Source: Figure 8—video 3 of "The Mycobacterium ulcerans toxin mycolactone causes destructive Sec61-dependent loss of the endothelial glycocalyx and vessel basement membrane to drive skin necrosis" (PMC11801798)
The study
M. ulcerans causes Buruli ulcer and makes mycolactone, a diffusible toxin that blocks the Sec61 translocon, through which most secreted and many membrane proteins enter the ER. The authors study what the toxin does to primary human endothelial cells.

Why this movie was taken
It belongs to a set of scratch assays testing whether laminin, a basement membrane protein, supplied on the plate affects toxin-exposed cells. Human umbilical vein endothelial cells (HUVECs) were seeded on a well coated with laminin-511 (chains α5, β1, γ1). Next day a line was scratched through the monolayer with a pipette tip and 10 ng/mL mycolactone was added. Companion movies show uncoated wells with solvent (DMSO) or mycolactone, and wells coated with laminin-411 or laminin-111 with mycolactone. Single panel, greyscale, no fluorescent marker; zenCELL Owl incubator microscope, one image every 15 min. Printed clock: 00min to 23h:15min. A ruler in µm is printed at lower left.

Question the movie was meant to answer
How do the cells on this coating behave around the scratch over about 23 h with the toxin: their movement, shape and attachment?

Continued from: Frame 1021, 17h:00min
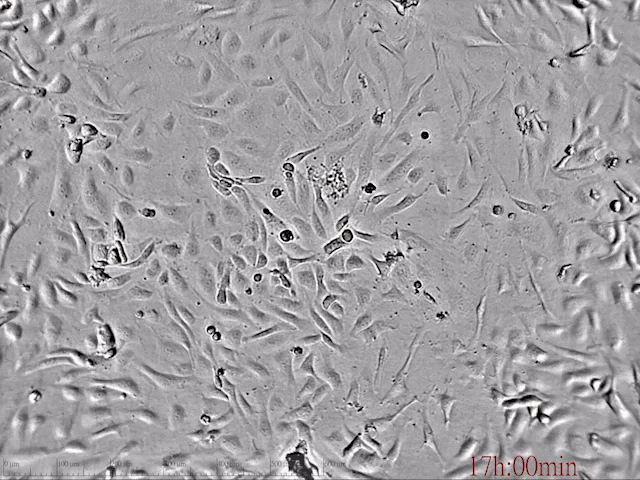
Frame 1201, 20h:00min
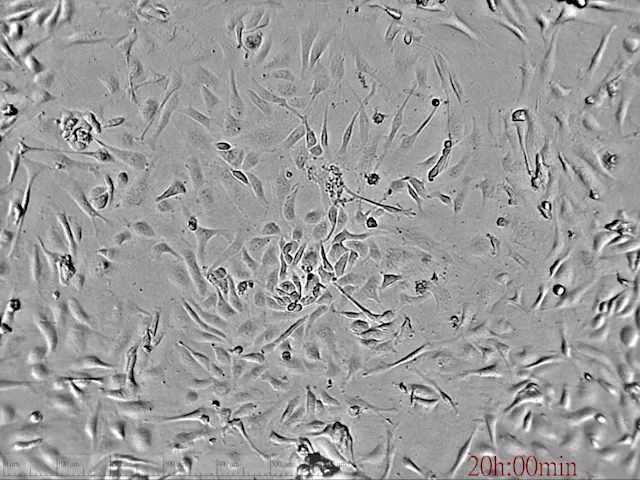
The endothelial cells are becoming a looser network of narrow cells at twenty hours, while division continues. Around 18h00 a row of cells joined the two fronts across the middle of the lower wound, leaving its main opening near the bottom. Meanwhile the left sheet thinned: bare substrate there rose from roughly a tenth of its area at 15h to over a fifth, about the same as in the lower wound. Wound and sheet now differ little, because cells spread into one while parting in the other. Junction loss could produce this; in dermal microvascular endothelial cells, mycolactone roughly halves surface VE-cadherin by 24 h (PMC4504485). Crawling and crowding also change cell shape.

Below the granular clump, sharply outlined cells gathered into a tight cluster by 19h30 that persists at 20h00, suggesting local retraction or mutual adhesion. The far-left curved cluster broke up and shifted, whereas the upper-left group became coarsely lumpy; it has switched texture before, so death is unproven.

The lower-left pair flattened by 17h30, and a cell near the upper right front rounded by 17h30 and was paired at 18h00. The ball I considered probably dying gave way to plump attached cells by 18h00, so delayed division or respreading is likelier. Adhesion largely persists, compatible with laminin-511 support but not proof.

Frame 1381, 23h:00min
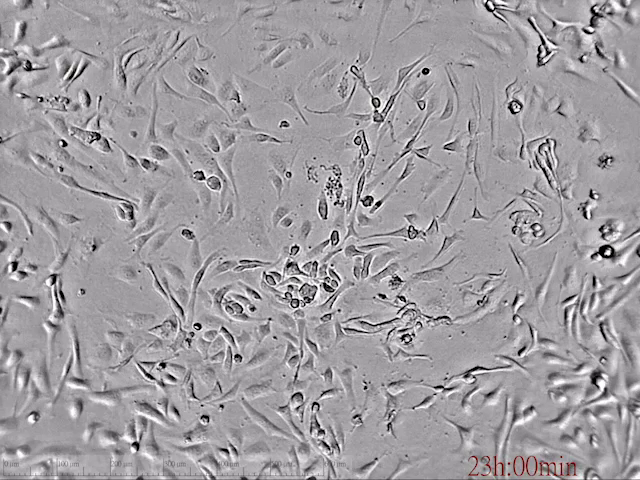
The endothelial cells are now gathering into knots and cords rather than restoring a flat sheet. The cluster below the granular clump tightened, with plump cells packed together and apparently piled up by 22h00–22h30. Slender cells fan out around it, and a cord runs past the clump into the upper wound. A second, smaller knot drew together in the former lower gap by 21h00–21h30, then loosened by 22h30. Cells that pull on neighbours more strongly than they grip the substrate would probably gather like this. Their mutual attachment argues against complete junction loss, although toxin may still have weakened contacts.

Lower in the wound, one spindle well over 100 µm long reached most of the way across by 20h15–20h45 and pulled away from the left side by 21h00. A cord of several cells rejoined the sides by 21h45–22h00 and still spans the space at 23h00. A strand above it joined at 21h30–22h00 but had parted by 22h15. Some bridges therefore last over an hour, yet the substrate between them stays bare.

A close pair near the right front at 21h30, probably daughters, stayed plump for at least 30 minutes, so recovery was not prompt. Dark rounded bodies at the right margin could be dying or dividing. After 23 hours most cells remain attached and motile, which fits laminin-511 support but does not establish it.

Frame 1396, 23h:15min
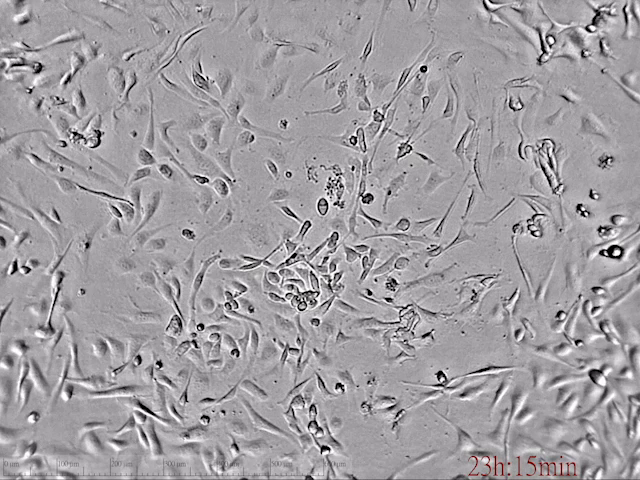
The endothelial cells are still dividing, gripping and rearranging at the end of the recording. Just below the granular clump, a narrow cell has become a smooth oval with a dark midline band, which suggests aligned chromosomes in mitosis, though the movie ends before division. The tight knot has partly opened into separate elongated cells around a smaller rounded core, so the gathering I described at 23 h is at least partly reversible. Cells there probably still compete between holding neighbours and holding the substrate.

In the lower wound, the cord from the right sheet still spans most of the space, now with a dark compact cell beside its left part, while the substrate above it stays bare and the sheet unsealed. At the upper left, a granular cell has become a lumpy, refractile cluster; death is possible, but such textures have reversed earlier. After 23 h 15 min, cohesion and continuous coverage are poor but most cells remain attached, compatible with laminin-511 support of adhesion without showing its cause.

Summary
Endothelial cells close a wound by gripping matrix through integrins and pulling neighbours along through junctions. Mycolactone blocks Sec61-dependent renewal of many adhesion and matrix proteins, so defects should emerge as existing proteins turn over. Here lamellae spread by 45 min and cell bodies followed by 2h15. The roughly 550–600 µm gap narrowed to about 300–350 µm by 5h15. At 7h15 leaders began breaking away, and from 9–10 h scattered cells loosely filled the upper wound. The lower gap filled slowly: its widest passage was still about 170–190 µm at 10h45–13h, roughly 110–150 µm at 15 h, and around 18h00 a row of cells joined the fronts across its middle. Cells divided throughout, and many daughters flattened within 15–30 min, showing that adhesion still worked. From about 15 h the sheet itself opened: bare substrate behind the left front rose from roughly a tenth of the area at 15 h to over a fifth by 20 h, matching the lower wound. By 20–23 h cells formed a network of spindles, cords and knots. Most stayed attached and motile, but no continuous sheet was restored.

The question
On laminin-511 with toxin, the cells migrated in, stayed largely attached and kept moving to 23h15, but they lost their flat, cohesive form. The failure was less of entry into the wound than of staying joined: the wound ended about as sparsely covered as the thinned sheet. Early advance shows between 00min and 5h15, loose filling at 10h45, and the spindle network at 23h15. In the companion uncoated wells, solvent-treated cells closed a wider gap into a continuous flat sheet by about 10h45, whereas toxin-treated cells ended as scattered, narrow cells, so toxin is the likely cause of the lost cohesion. At 23h15 a rough texture-based estimate puts bare substrate at about 1% with solvent, 41% with toxin uncoated, 45% with toxin on laminin-411, 34% on laminin-111 and 29% here. This ordering fits better coverage on laminin-511. It is one field per condition, with different starting gaps, densities and contrast, so it supports a partial benefit without proving it.

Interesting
1. Division persisted under toxin. Pairs still formed and respread at 16–18 h, so existing integrins may suffice for re-attachment. In fibroblasts, G0/G1 arrest is reported at 48–72 h with higher doses (PMC4125307), so 23 h may precede any arrest. I am confident of the divisions, less so of the mechanism. Test: track mitoses and respreading times with a DNA reporter, with and without toxin, laminin and β1-integrin-blocking antibody.

2. The late knots and cords suggest that cells pulled on neighbours more strongly than they held matrix, even though mycolactone roughly halves surface VE-cadherin by 24 h in dermal microvascular endothelial cells (PMC4504485). A second knot in the old gap gathered by 21h30 and loosened by 22h30, and the main one partly opened by 23h15, so gathering is at least partly reversible. Confidence is moderate for the pattern and low for the cause. Test: combine traction force microscopy with VE-cadherin imaging, then inhibit ROCK.

3. Some cells switched between granular and smooth, sharply outlined states within 15–30 min, at 13–14 h behind the upper right front and in the left sheet, and between 15h45 and 17h near the far-left margin. Transient blebbing of retracting cells is likelier than death; late apoptosis mainly came after day three in dermal endothelial cells at a similar dose (PMC4504485). Confidence is moderate for the reversals, low for the mechanism. Test: image a membrane marker with a caspase-3/7 reporter and a viability dye.

